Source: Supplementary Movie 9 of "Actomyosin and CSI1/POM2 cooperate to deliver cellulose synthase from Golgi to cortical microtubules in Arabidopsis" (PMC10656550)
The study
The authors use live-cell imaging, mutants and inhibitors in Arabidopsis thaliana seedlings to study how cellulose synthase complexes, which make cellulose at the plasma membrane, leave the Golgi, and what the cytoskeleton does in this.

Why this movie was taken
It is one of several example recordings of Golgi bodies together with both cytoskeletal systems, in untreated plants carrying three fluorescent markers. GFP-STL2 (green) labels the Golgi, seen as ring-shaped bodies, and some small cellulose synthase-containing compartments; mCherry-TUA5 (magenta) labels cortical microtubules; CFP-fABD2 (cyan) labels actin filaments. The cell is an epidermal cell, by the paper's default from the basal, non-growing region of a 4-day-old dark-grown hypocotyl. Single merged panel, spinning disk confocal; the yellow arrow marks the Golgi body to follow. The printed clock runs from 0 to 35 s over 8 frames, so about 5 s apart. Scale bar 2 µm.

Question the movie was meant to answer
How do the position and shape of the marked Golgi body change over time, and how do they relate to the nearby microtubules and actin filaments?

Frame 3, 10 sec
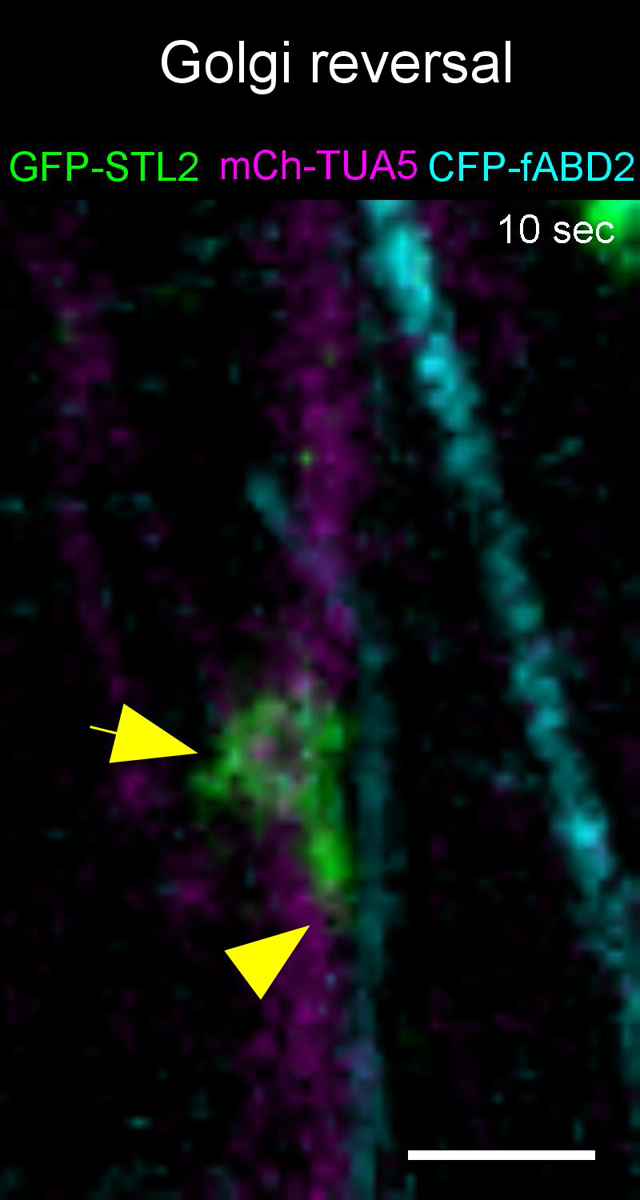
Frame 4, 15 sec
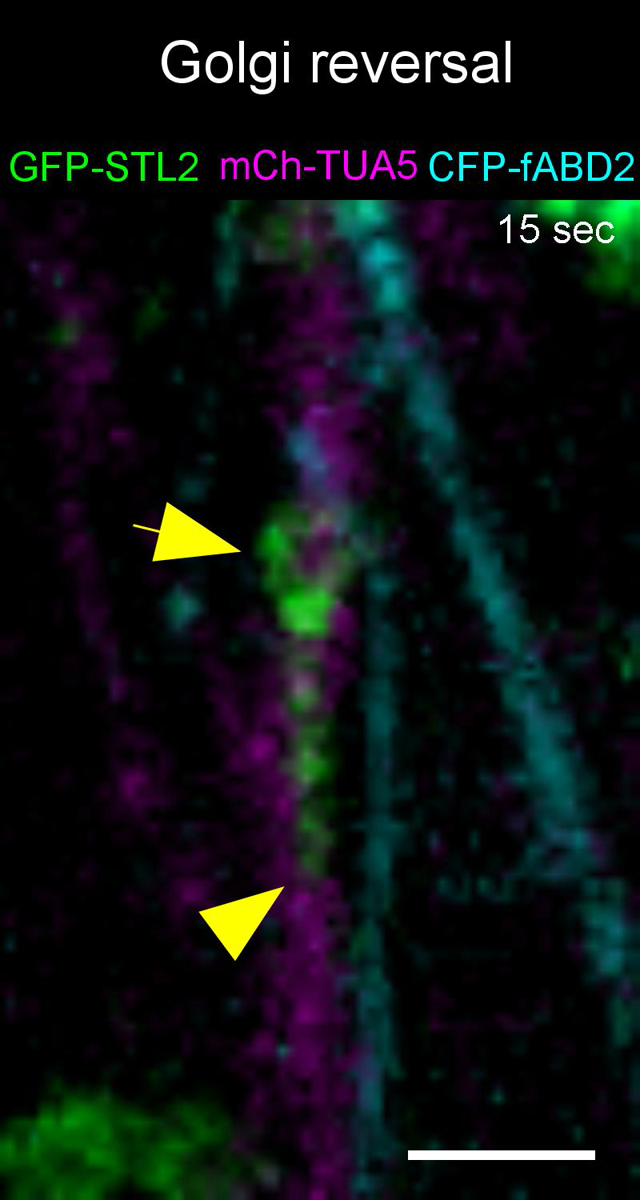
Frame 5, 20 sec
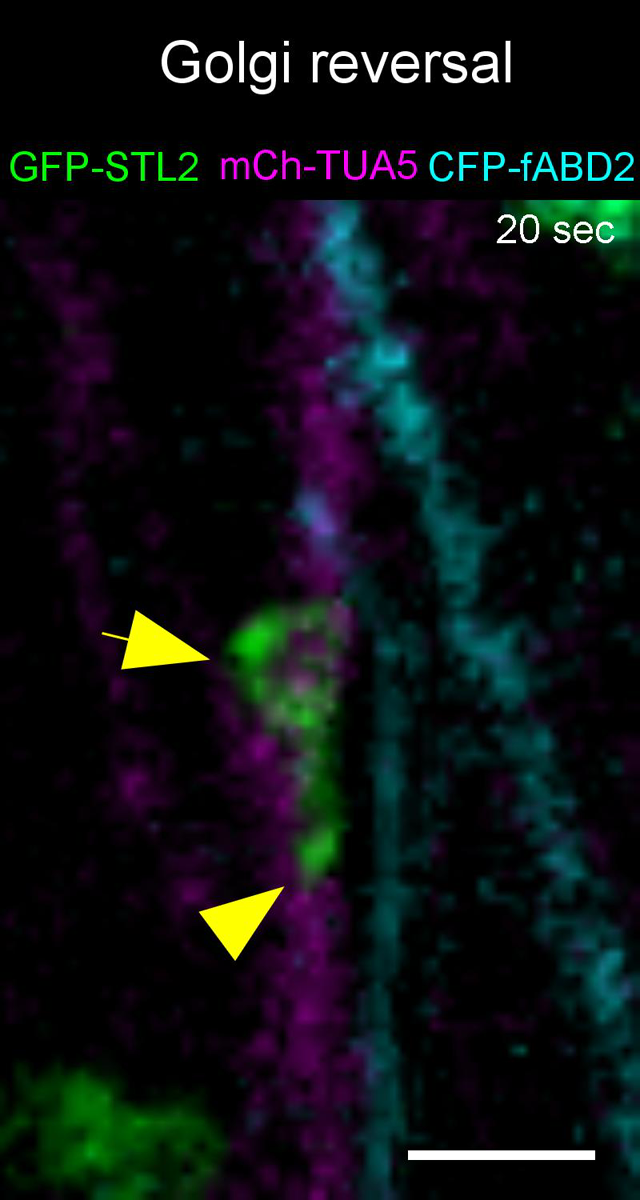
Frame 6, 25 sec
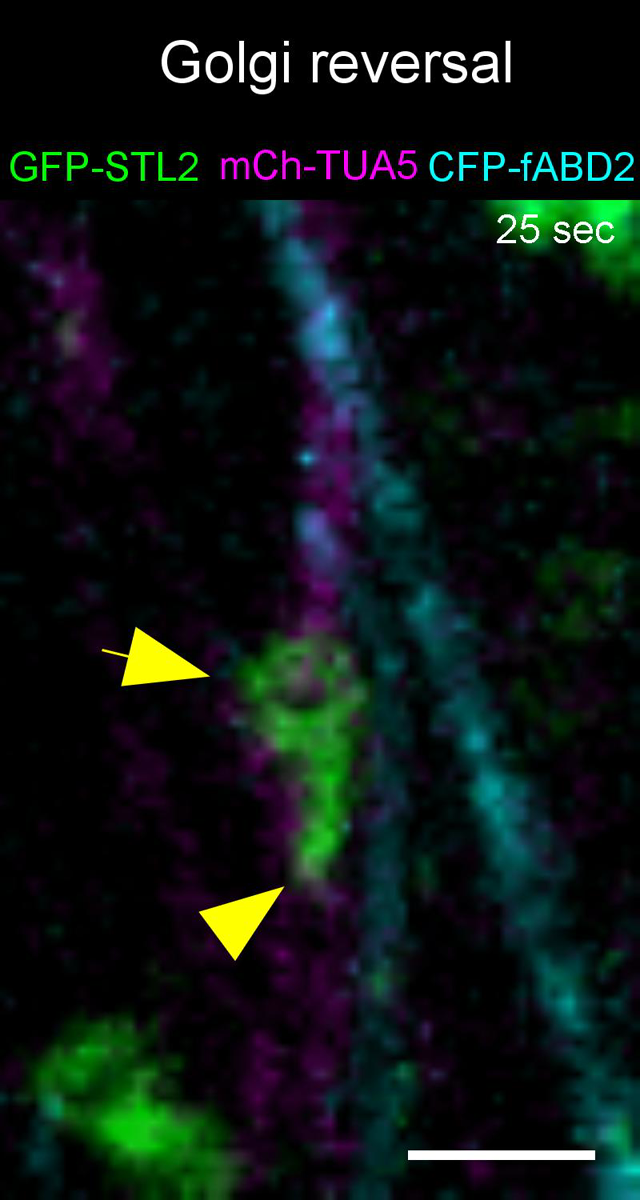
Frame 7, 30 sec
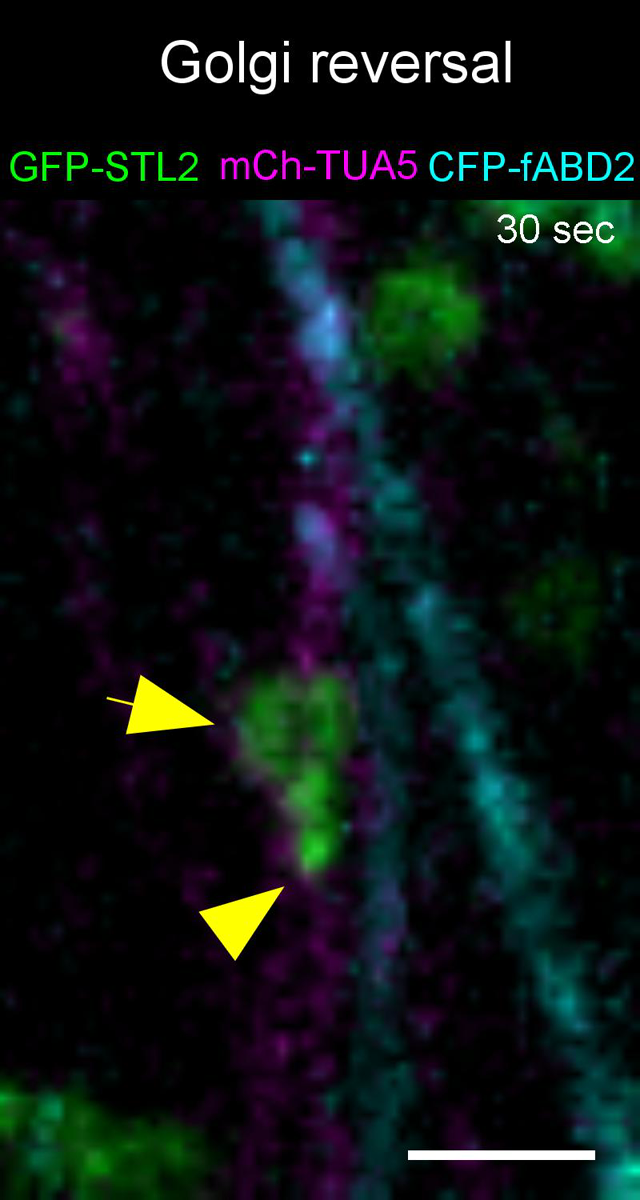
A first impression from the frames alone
A near-separated tip compartment that appears to be taken back. Seen: at 15 s the tail is thin and beaded with a faint tip. At 20 s a bright STL2 bulb sits at the tip, joined by a dimmer neck. At 25 s the tail is thick and bright, at 30 s two lumps remain at tip and base, and by 35 s no tail is visible. Inference: stretching brought the tail close to pinching off a small compartment, and loss of pull let the bulb flow back. Separation would then depend on how long tension lasts, with this event as an aborted release. STL2 moving into the tip within 5 s could be sorting, or simply beads merging as tension falls.

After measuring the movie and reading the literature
A stretched Golgi tail shortens without breaking
In one recorded event, a Golgi body drew out a beaded tail whose end came to rest beside a microtubule, then moved back towards that end, and the tail shortened and disappeared without leaving a free compartment behind.

Arabidopsis Golgi bodies can attach a patch of membrane to a cortical microtubule, move on along actin and draw out a tail, which may break and leave a small cellulose synthase compartment. The first reader proposed that here a tip compartment nearly separated and was taken back, and that time under tension decides the outcome.

The decisive tests cannot be run: there is no bleaching, sampling is every 5 s, and Movie 9 is the only reversal supplied. What follows concerns one event.

The shapes are real. At 15 s the tail has three beads with dips above background. At 20 s a bright tip sits beyond a dimmer shaft; at 25 s the tail is thick; at 30 s there are two lumps; at 35 s only a ring.

The reading is weaker. The distal tail was bright already at 10 s and dimmest at greatest stretch. From 15 to 20 s the tail lost 37% of its length and its total signal did not rise, so gathering of signal in a shorter tail is enough for the step the reader named. Against this, tip signal rose from 20 to 30 s (28.8 to about 41), within or near frame-to-frame variation. The distal piece separates only at the highest of three thresholds. The neck comparison is undecided: Movie 7 had a weaker relative neck in 4 of 4 frames before it broke, but Movie 2 had about the same ratio just before rupture. The profile does detect a break, falling to near zero after rupture in 2 of 2 movies.

The tip first slid, then stayed in place in 4 of 4 frames from 15 to 30 s while the ring moved back towards it, stopping just short of that place at 35 s. The authors call this Golgi reversal, 10 of 71 events, and use this event as their example. In their Fig. 4c reversal the linker CSI1 stays put. That CSI1 holds the tip here is inference.

The duration idea is largely answered by the paper: stretching time does not differ between rupture and reversal, whereas maximal length does; xi3KO shows more reversals and longer stretching. Supplementary Fig. 5, with the inhibitor, was read as text only.

Two cautions: the actin layers at 25 and 30 s are virtually the same image (correlation 0.954), and the movie's scale bar differs from Fig. 2a by about 1.6 times. By the figure's bar the tail reached about 1.6 um, within the published reversal range.

Overall: a reported event with an over-read detail; a brief constriction remains possible.

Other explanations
1. ABORTED PINCH-OFF, the tip compartment reabsorbed. About 15%.
For: distal dip at 15 s; neck/tip 0.33-0.43 overlaps Movie 2 at 5 s before rupture (about 0.40).
Against: Movie 7 had ratios of about 0.16-0.30 in 4 of 4 frames at 15-30 s and was joined for at least 15 s at those values before it broke. Caveat: that tail is curved and lies near actin, so a straight profile and cyan subtraction may understate its neck. One rupture each way cannot decide it.

2. STL2 SORTING OR FLOW INTO THE TIP. About 10%.
For: tip signal rose from 20 to 30 s. Against: bright distal signal existed at 10 s; no rise in total tail signal from 15 to 20 s, the interval the reader named.

3. TIME UNDER TENSION decides rupture against reversal. Not supported.
The paper finds no difference in stretching time between these groups (both about 20 s; 42 and 10 events) but a difference in maximal length (Fig. 2b,c). In xi3KO, stretching time is longer in all three groups (Fig. 3e). Time is shorter for tail-end retraction only. "Not significant" with 10 reversals does not prove equality.

4. FOCUS OR DISPLAY changes contribute to tip brightness (20-30%, can coexist with any of the above). Whole-object signal varies from 178 to 234. They cannot give the length change or stationary tip.

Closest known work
Nearest: PMC10656550 (source, opened by keyword passages and Figs 2-4). Same event, same outcome. Left over here: an STL2 profile along one tail, plus two data cautions. These are measurements, not a new phenomenon.
PMC5665954 (passages opened): RAB6, KIF20A and Myosin II in fission of mammalian Golgi carriers; tension is mentioned as one possibility. Different motors and cargo; no anchored-tail reversal in the passages read.
PMC5576516 (passages opened): friction-driven scission, elongation breaks protein-scaffolded tubes while bare tubes survive. Different membranes; a general lead only.
PMC12778047, PMC4021352: seen as search results only, not opened.

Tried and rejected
Bulb as new at 20 s: rejected, bright distal signal at 10 s. Import into the tail at 15-20 s: no rise; at 20-30 s a rise was found and is not explained away. Complete gap at 15 s: only at the highest of 3 thresholds. Neck ratio as a predictor: tried on 2 ruptures, one below and one equal to this event, so undecided. Positive control: after rupture the same profile falls to near 0 in 2 of 2 movies. A tail longer than every plotted reversal: rejected once the scale-bar mismatch was found. Repeated layers: CFP at 25/30 s only; the similar checks in Movies 2, 7 and 8 showed no pair as close in cyan or red. Movie 8: by eye only. Tail base and windows were set by hand.

